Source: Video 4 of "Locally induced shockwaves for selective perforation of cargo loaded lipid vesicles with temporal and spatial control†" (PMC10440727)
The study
The authors focus the near-infrared laser (1064 nm) of optical tweezers on single opaque, light-absorbing polystyrene microparticles (2.8 µm, streptavidin-coated, containing iron oxide) and test what this does to nearby lipid membranes, in giant vesicles and in living cells.

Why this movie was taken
It is part of the tests on living cells. Cultured human endothelial cells (HUVEC) were loaded with calcein AM, which enzymes inside the cell convert to fluorescent calcein; calcein cannot cross an intact membrane, so brightness reports dye held in the cell. Microparticles were bound to the cells and the laser was aimed at a microparticle at a power above 5 mW, the high end of the powers used. Single greyscale panel, 60× water-immersion epifluorescence microscope. Playback is twenty times faster than real time; the frame interval and the moment of illumination are not given. Scale bar 10 µm.

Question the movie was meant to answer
Does laser illumination of a microparticle at this power affect the cells around it, and if so, which cells and how?

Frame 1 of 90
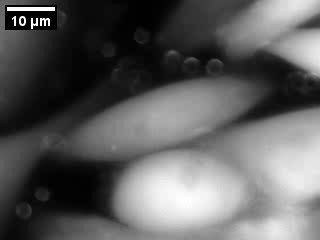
These human endothelial cells are holding their calcein, so their plasma membranes appear intact as the movie opens. Esterases in the cytosol cut calcein AM into charged calcein, which is trapped behind the lipid bilayer and fills each spindle-shaped cell smoothly out to its edges. The cells differ in signal: the elongated cell in the middle is moderate, and the rounder cell below it is much brighter. In widefield fluorescence this probably reflects cell thickness as well as dye load and esterase activity, so each cell is best compared with itself over time.

The 2.8 µm microparticles show as faint rings in the dark gaps, several of them close to the upper margin of the middle cell. Those gaps may be cell-free or hold thin, poorly loaded cells.

The experiment asks what happens when iron oxide in one particle absorbs the laser and turns it into intense local heat. Heat, or a vapour bubble if the water boils, could open the nearby bilayer. Calcein is small, so a lasting hole should drain a cell within seconds to minutes, while a resealing pore would cost only part of the dye. Intact neighbours should keep theirs, serving as internal controls. No cell shows leakage or blebbing yet, and the frame does not reveal which particle will be targeted.

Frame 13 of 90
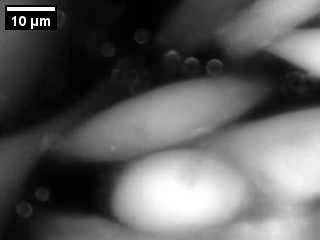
Most of the endothelial cells are still holding their calcein, but not all equally. The middle cell keeps its smooth signal and spindle outline, within about two percent, so its membrane remains a working barrier. The rounder cell and its large neighbour gain about four percent, probably because esterases are still cleaving leftover calcein AM; leakage would do the opposite.

The elongated cell across the gap and the dim cells at the far left, including the one at the spindle's tip, already lose 12 to 15 percent. An exposure change would move every cell the same way, so these cells differ in how they gain or lose dye. Export may contribute: transporters of the MRP family carry calcein out of intact cells (PMC2374556). Bleaching without replacement by fresh dye is another possibility, and slow leakage cannot be excluded. Nothing yet marks a sudden wound in any cell.

The dim patch near the rounder cell's upper edge persists; it may be an opaque microparticle or a vacuole that excludes dye. The particles by the middle cell hold their places, consistent with attachment.

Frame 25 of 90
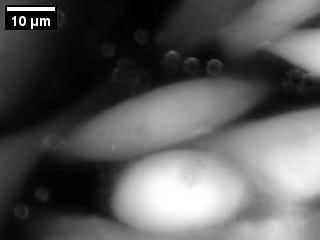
The middle endothelial cell is still retaining its calcein, losing only two to three percent, so it has no lasting breach. The rounder cell and its large neighbour hold level, although the rounder cell is so bright that most of its centre sits at the display limit, where a small loss would be hidden.

The elongated cell across the gap and the dim cells at the far left fade by about 15 percent again, at close to their earlier steady pace. A constant fractional loss fits bleaching or slow export better than a sudden wound, and the sharp difference from the middle cell under the same lamp suggests that the cells replace or expel dye at different rates.

The cluster between the tip of the middle cell and its bright neighbour shifts its texture, and the outermost of the two particles in the gap beside the rounder cell wanders by just under one micrometre. Loose tethering with thermal motion could explain this. A laser pull is possible, but the bright cell next to the cluster keeps its sharp edge, with no sign of damage there.

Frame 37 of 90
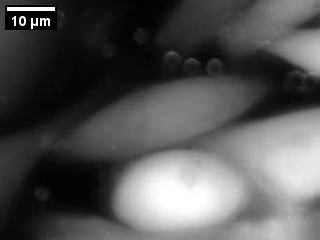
The middle endothelial cell is breached and begins to lose calcein as the particle cluster beside it breaks up. In frame 30 the cluster blurs and the adjoining part of the cell dims by roughly eight percent, mostly recovering in frame 31. That is too reversible for lost dye; a brief shadow or optical disturbance, perhaps a vapour bubble, could do it. By frame 32 the cluster is gone, and a diffuse, lasting glow appears about 10 µm away across the gap, probably scattered particle material. This looks like a violent break-up, as laser heating could cause, though neither beam nor bubble is visible.

The sustained loss starts nearest the former cluster, about 11 percent by frame 32 against two at the far tip, then spreads along the spindle: a local opening draining a cytosol that takes time to mix. By frame 37 the cell has lost 15 to 26 percent. Its margin facing the cluster advances about half a micrometre while part of the opposite margin draws in, so the cell body shifts or relaxes slightly, without blebs.

The other cells show no matching break in their signal. The outer particle in the far gap also vanishes, in frame 37.

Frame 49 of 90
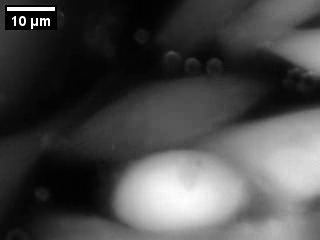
The middle endothelial cell keeps losing calcein, so its membrane has not resealed. Its signal falls by roughly a third, and the early difference between the side nearest the vanished cluster and the far tip evens out. The cytosol is now draining as one mixed pool, with no plateau that would mark resealing. The margin stays slightly advanced, and there is no blebbing or collapse.

The rounder cell and its large neighbour lose only four to six percent. The elongated cell across the gap and the dim cells at the far left fade by 15 to 17 percent, little different from before the break-up, so nothing suggests that they were wounded with the middle cell. Calcein passes gap junctions in other cells (PMC4175751), and cultured HUVEC can be dye-coupled (PMC8306600). The bright neighbours' retention suggests few or closed contacts here, perhaps because calcium entering the wounded cell shut them.

The three particles along the upper margin stay put, so leakage does not require them to move. The diffuse material across the gap persists and turns speckled, as settling debris would, while a particle beside it loses its ring. Another particle drifts into view at the edge of the field, below the gap beside the rounder cell.

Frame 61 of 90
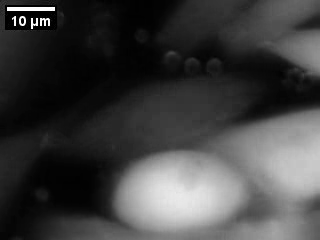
The middle endothelial cell is still draining calcein, so its breach remains open and repair has not caught up. Its signal falls by roughly another third, nearly the same fraction as over the previous interval, as a well-mixed cytosol would do through an opening of fairly steady size. The other cells now fade slightly faster, by about eight percent in the rounder cell and its large neighbour and about 17 percent across the gap. The part of the loss owed to the wound is therefore shrinking a little, through a narrowing opening or because stray light from bright neighbours makes up more of what remains.

The spindle fades as a whole without visible blebbing or shrinkage, though its margins are now so faint that small shape changes could be missed. In HUVEC wounded by a laser, calcium-dependent repair restores the barrier within about 30 seconds (PMC10161044). Here the wound probably exceeds that capacity, and survival is doubtful, but dye loss alone does not prove death.

The three nearby particles stay attached; the particle that had drifted into view at the field edge moves mostly out again, without an obvious link to the leak.

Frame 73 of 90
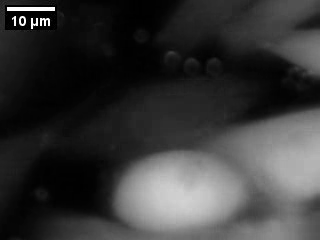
The middle endothelial cell is still losing calcein, a little more slowly: its signal falls by just under 30 percent, against about a third in each of the two previous intervals. The loss remains gradual and even along the spindle, so there is no sign of a second, sudden breach. The slowing could mean that the opening is narrowing. More probably, the remaining signal is approaching a floor set by out-of-focus light from bright neighbours and by calcein held in organelles, so it is not evidence of repair.

The rounder cell and its large neighbour now dim more clearly, by about a tenth, while the cells across the gap fade by about 15 to 17 percent. Because cells with no contact with the wounded one fade at least as fast as those beside it, drainage through gap junctions is a poor explanation. Bleaching must contribute, including in the middle cell, but the different rates mean that dye production or export also varies between cells. The intact cells keep their outlines and the three particles beside the wounded cell stay attached; the only loss that began with the break-up is in that one cell.

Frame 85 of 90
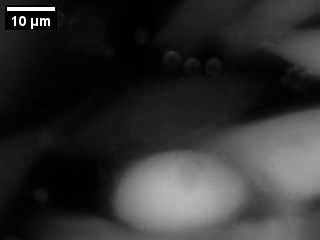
The middle endothelial cell is still losing calcein, so its membrane has probably stayed open to the end of this stretch. Its signal falls by about another quarter, while the rounder cell and its large neighbour lose about 12 percent. If its remaining light were only stray glow from those neighbours, it would fade no faster than they do. Even the elongated cell across the gap loses only about 16 percent. The difference favours continuing leakage over a floor already reached, though at such low signal the estimate is rough.

The other cells dim smoothly with unchanged outlines. The elongated cell has kept nearly the same fractional rate throughout, as simple bleaching or steady export would give. The rounder cell and its large neighbour have instead accelerated; fresh calcein from residual calcein AM may have masked their bleaching at first.

The three particles beside the wounded cell remain attached. Rapid loss dating from the break-up thus remains selective for one cell and lasting, with no visible resealing, though whether that cell dies remains untested.

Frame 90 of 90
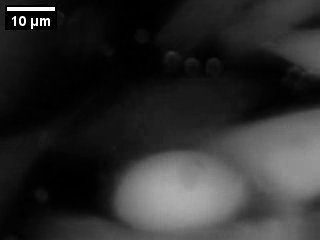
The wounded endothelial cell has lost about five-sixths of its calcein signal and still fades, by roughly a tenth over this short interval. That is close to what the previous rate predicts and faster than its neighbours' decline, so slow leakage probably continues, although some of the faint remainder must be stray light and retained dye. Late resealing cannot be excluded, and the dye does not recover.

The rounder cell and its large neighbour dim by only about five percent, at much the same pace as before, and keep smooth outlines. The cells across the gap lose about seven percent, also as before. The three particles beside the wounded cell remain attached.

Overall, one cell abruptly loses its barrier while the cells touching it do not, which fits damage confined to the membrane near a heated particle that broke apart. The cells across the gap fade heavily too, but from the start and without a break, so their loss has another cause or an earlier one. The link to the laser rests on the experimental design and on the cluster breaking up as leakage began, since neither beam nor heat is visible. Whether the cell dies would need a test such as propidium iodide entry.

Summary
Endothelial esterases turn calcein AM into charged calcein, which an intact plasma membrane retains; an absorbing particle heated by the laser could open that membrane. Only frame numbers can be given, because the interval is unknown. From frames 1 to 29 the middle cell keeps nearly all its dye. In frame 30 the particle cluster beside it is disturbed and the adjoining part of the cell dims briefly. By frame 32 the cluster is gone, diffuse material appears about 10 µm away, and sustained loss begins, first on the side facing the cluster and then along the whole spindle. The margin facing the cluster advances about half a micrometre, without blebbing or collapse. The difference along the cell evens out by frame 49, and by frame 90 about 83 to 86 percent of the signal is gone. This fits a local, lasting opening draining a cytosol that mixes along the cell.

The rounder cell and its large neighbour lose only about a third, mostly late. The elongated cell across the gap and the dim cells at the far left lose about 70 percent, but steadily from the first frames and with no break at frames 30 to 32.

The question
The movie answers this partly. One cell, the one beside the cluster that breaks up, switches from stable to falling fluorescence within two or three frames of that event. The speed, the place where loss starts and the scattered material all support membrane permeabilization by a particle that broke apart violently. The effect looks local: no other cell changes its course then, although the rounder cell is at the display limit and could hide a small early loss. Neither the beam, its timing, nor an unilluminated control is shown, so the laser's role is inferred. Three other particles stay attached close to the same cell throughout, so their mere presence does not breach it. Dye loss does not establish cell death.

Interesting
1. The break-up comes with a brief, reversible dimming of the nearby cytosol and a small advance of the cell margin, before most dye is lost. A vapour bubble or thrown particles could shade the cell for a moment, and the push or a loss of tension could move its edge. This is a guess from one or two frames. High-speed bright-field imaging with the laser timing recorded would test it.

2. The wounded cell drains gradually and never regains a stable level. HUVEC wounded by a laser can reseal within about 30 seconds when calcium is present (PMC10161044), so repair may be overwhelmed or heat-damaged here. I am moderately confident, since bleaching and stray light distort the late curve. Dextrans of graded size would estimate pore size; propidium iodide added at later times, with calcium varied, would test repair and viability.

3. Undisturbed cells fade at very different rates: the elongated cell from the start, the rounder cell only late after a slight rise. Some cells may still be making calcein while others export it, since MRP transporters carry calcein (PMC2374556); slow leakage is also possible. The difference is clear, its cause uncertain. Transporter inhibitors and a no-laser control would separate these.

4. The rounder cell keeps its calcein while touching, or lying over, the draining cell. Gap junctions between them may be absent, or closed by calcium entry acting through calmodulin (PMC8658047). This is tentative, because contact is not proven. Calcium imaging, dye-transfer tests before wounding and gap-junction blockers would test it.

